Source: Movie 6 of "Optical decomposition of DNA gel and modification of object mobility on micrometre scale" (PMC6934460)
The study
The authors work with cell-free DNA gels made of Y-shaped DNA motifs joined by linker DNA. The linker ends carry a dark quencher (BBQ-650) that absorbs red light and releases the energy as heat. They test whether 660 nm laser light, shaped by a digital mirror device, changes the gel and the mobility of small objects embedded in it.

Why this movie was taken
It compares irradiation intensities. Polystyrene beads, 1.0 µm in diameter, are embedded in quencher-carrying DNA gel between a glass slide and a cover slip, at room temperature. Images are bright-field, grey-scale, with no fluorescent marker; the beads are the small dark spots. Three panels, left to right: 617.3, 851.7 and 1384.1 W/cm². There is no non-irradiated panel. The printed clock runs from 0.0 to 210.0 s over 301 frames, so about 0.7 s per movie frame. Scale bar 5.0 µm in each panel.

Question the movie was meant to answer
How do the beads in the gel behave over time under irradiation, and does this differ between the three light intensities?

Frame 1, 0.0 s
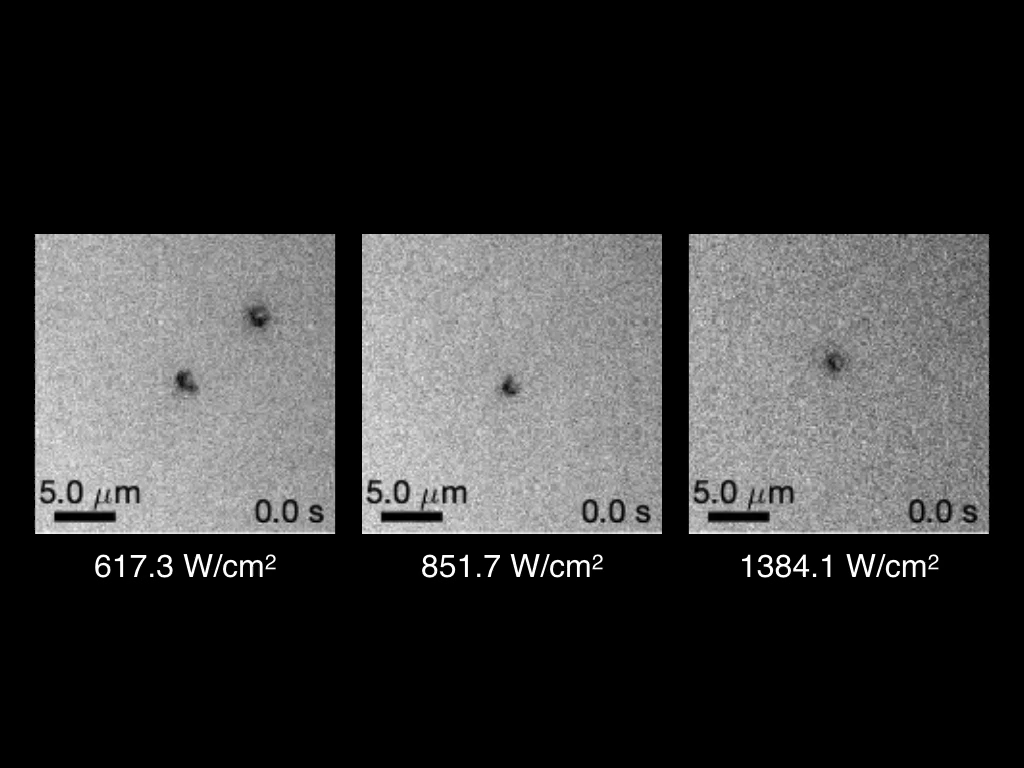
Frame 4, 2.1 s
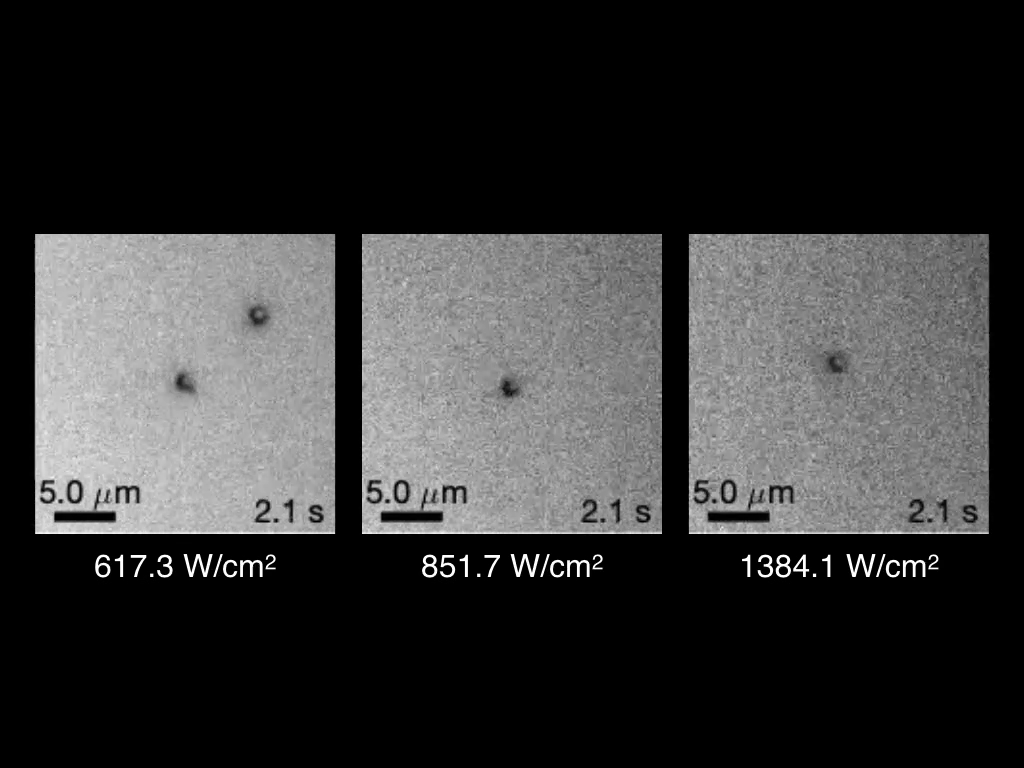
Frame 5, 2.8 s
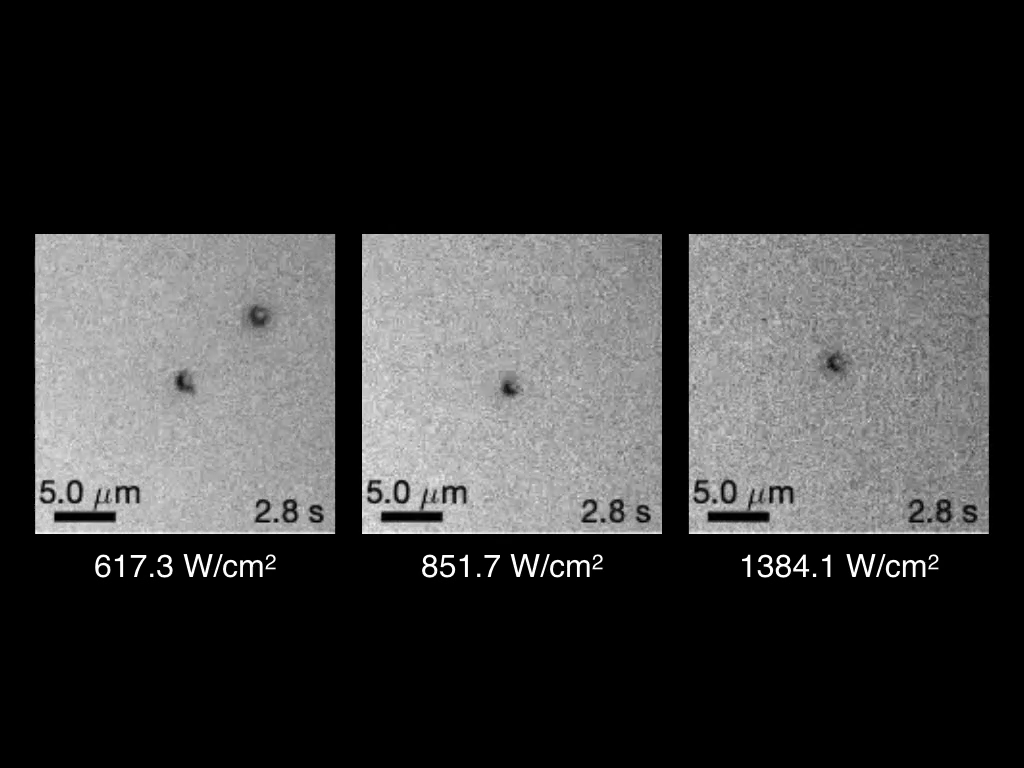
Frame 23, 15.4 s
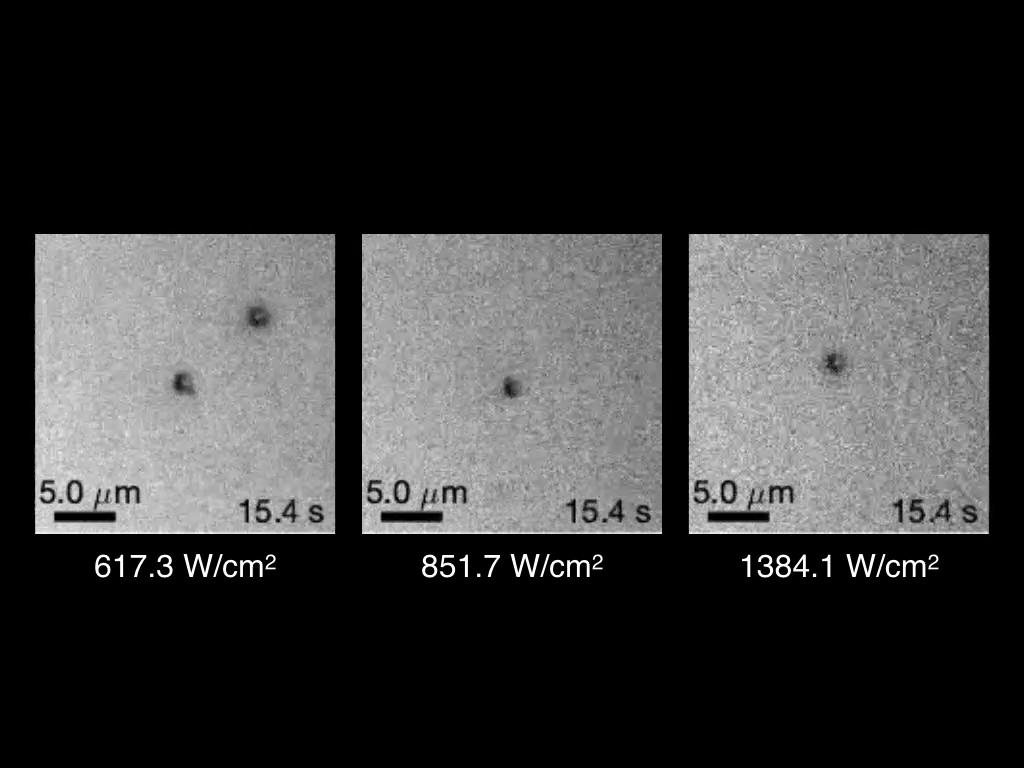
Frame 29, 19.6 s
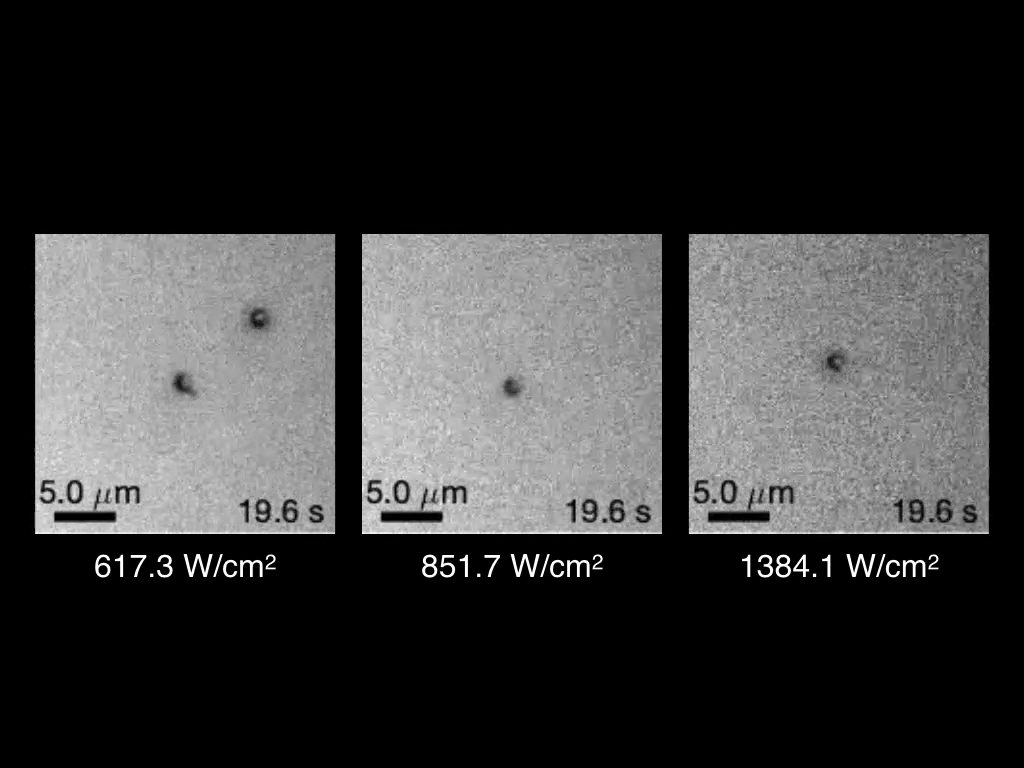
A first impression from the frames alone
Bead is carried one way by a gel that still suppresses its random motion. Seen: the bead creeps in nearly one direction from the first tens of seconds, speeding up from about 0.015 to about 0.1 µm/s, with almost no scatter about its path. Established: drift speed and diffusion coefficient give the pulling force, F = v·kT/D. Inference: taking about 0.09 µm/s and a mobility at least about 100 times below water (D near 0.004 µm²/s or less), a force acting on the bead alone would be at least roughly 0.1 pN. That is hundreds of times the buoyant weight of a 1 µm polystyrene bead. It is also several times the roughly 0.02 pN expected if the bead absorbed all the light falling on it. The still-connected network therefore probably moves and takes the bead along, through thermal expansion, release of stored stress or heat-driven flow of softened gel. Thermophoresis would need a steep temperature gradient. Stage drift is not excluded, but the companion dark recording drifts only about 0.01 µm/s.

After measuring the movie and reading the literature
One bead slides before its heated gel loosens
In one of three light-heated DNA gels, the single trapped plastic bead slid about 4.5 micrometres nearly straight and sped up while its random jiggling stayed too small to measure, so the gel or the whole sample around it was probably moving, though the movie cannot say which.

The deciding test cannot be run here. There is one bead in the 851.7 W/cm² field, nothing fixed to the glass and no dark recording of that field. What follows rests on 1 of 4 irradiated beads, in 1 of 3 irradiated fields.

A gel that melts should free a trapped bead to wander. This bead first glides. Two trackers agree that its speed climbs from about 0.01 to 0.11 µm/s in two minutes, mostly toward image-right, covering 4.5 µm by 105 s. Its scatter about the path stays near the measurement noise of 0.03 µm, and simulation limits D to between 1.8e-4 and 1.0e-3 µm²/s. The same tracker measures D of 0.05-0.1 in loosened beads. The bead loosens at about 112 s and then bends away, so the first reader's observation holds to about frame 160 of 210.

Pulling one bead through so stiff a medium at that speed would take roughly 0.3-1 pN after 42 s, far above buoyant weight or light pressure (near-equilibrium assumed). Being carried is the simpler reading. By what is untested.

Evidence for the gel itself is indirect. At 66-105 s this bead moves at 0.078 µm/s; the dark beads move at 0.005 or less. In the paper's Fig. 5b/c, from a different field at lower power, gel clumps seem displaced by unequal amounts, about 5-6 and 2 µm (by eye).

Evidence against is substantial. The brightest field shows hardly any creep before loosening. Two beads in the 617.3 gel move as one for 32 s, but so do the same beads in the dark, so shared motion does not single out the gel. Early speeds overlap between light and dark, and the noisier dark bead reaches 0.027 µm/s in one 21-s window. The bead chamber had spacer beads but no tape, so whole-sample flow is credible. I put light-driven gel motion at about 45% and sample or stage drift at 35%.

The paper does not report directed motion; it reads displacement as Brownian motion and viscosity. Its dark baseline D, about 0.13 µm²/s, is over 100 times what I find on both dark beads of Movie 5, so 3 mPa·s for the intact gel is probably a localisation-noise figure. That is inference from two beads.

Papers I opened describe heat-driven tracer flows and DNA-gel stress release, not this creep. Beads riding in a deforming gel are familiar, so this is at most a new case. Many beads, with glass-fixed markers, would settle it.

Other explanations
Whole-sample, cover-slip or stage drift, including evaporation flow (about 35%). FOR: bead chamber had 10 µm spacer beads and no double-sided tape; the dark pair shares drift; early speeds overlap in light and dark; one bead cannot tell. AGAINST: dark drift does not accelerate and averages about 0.006 µm/s at 0-66 s; Fig. 5b/c shifts look unequal.
Force on the bead alone, optical or gravitational (<3%). AGAINST: force budget.
Thermophoresis of the bead (about 5%). AGAINST: S_T·grad T of at least 76-276 per µm after 42 s; with a recalled, unchecked Soret coefficient of 10-40 per K, several K per µm.
Liquid thermal expansion alone (about 5%). AGAINST (inference): should settle soon after light-on; creep accelerates for over 100 s.
Biased random walk (<1%). AGAINST: 4.5 µm versus about 0.6 µm expected at the loosest D limit.
Tracking, focus or repeated-frame artefact (<2%). AGAINST: two trackers, constant bead image, no duplicates.

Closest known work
Nearest opened: the source, PMC6934460: same beads and light; reports mobility and viscosity, not creep. Left as new: one bead's accelerating one-way creep before loosening.
PMC12031818 (passages read): theory of thermoviscous and thermal-expansion flows moving tracers. Same: local heating moves particles by moving the medium. Differs: scanned spot in simple liquid, zero net displacement at first order.
PMC4687040 (passages read): gelatin near sol-gel with polystyrene tracers. Same: heat-softened gel. Differs: 12-mm chamber, convection once melted.
PMC8641940 (passages read): DNA nanostar gels; mentions internal stress release. Differs: light scattering, no local light melting or carried beads.
PMC10275875 (search abstract only): enzyme-cut DNA droplets move when vacuoles pop; different driver.
Established: beads in a deforming gel report its displacement (traction force microscopy). Ten searches of open-access abstracts found no report of this creep; that is limited coverage.

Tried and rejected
Block matching of gel texture in Movies 1-4: locked to fixed scratches and the changing pattern, uninformative. Movie 5 irradiated as a replicate: it is the 617.3 panel. Co-movement of the 617.3 pair as proof of gel carriage: withdrawn, the dark pair does the same; my earlier 84-s window also ran past one bead's loosening at 66.5 s. The 'straightness 1.2' in a check is miscalculated and unused. Track points after about 180 s in the 851.7 panel: bead has left, tracker sticks at the border. Drift as the full cause of the paper's rise in D: rejected, D rises after drift removal in all 3 panels. Creep growing with power: rejected by the 1384.1 bead.

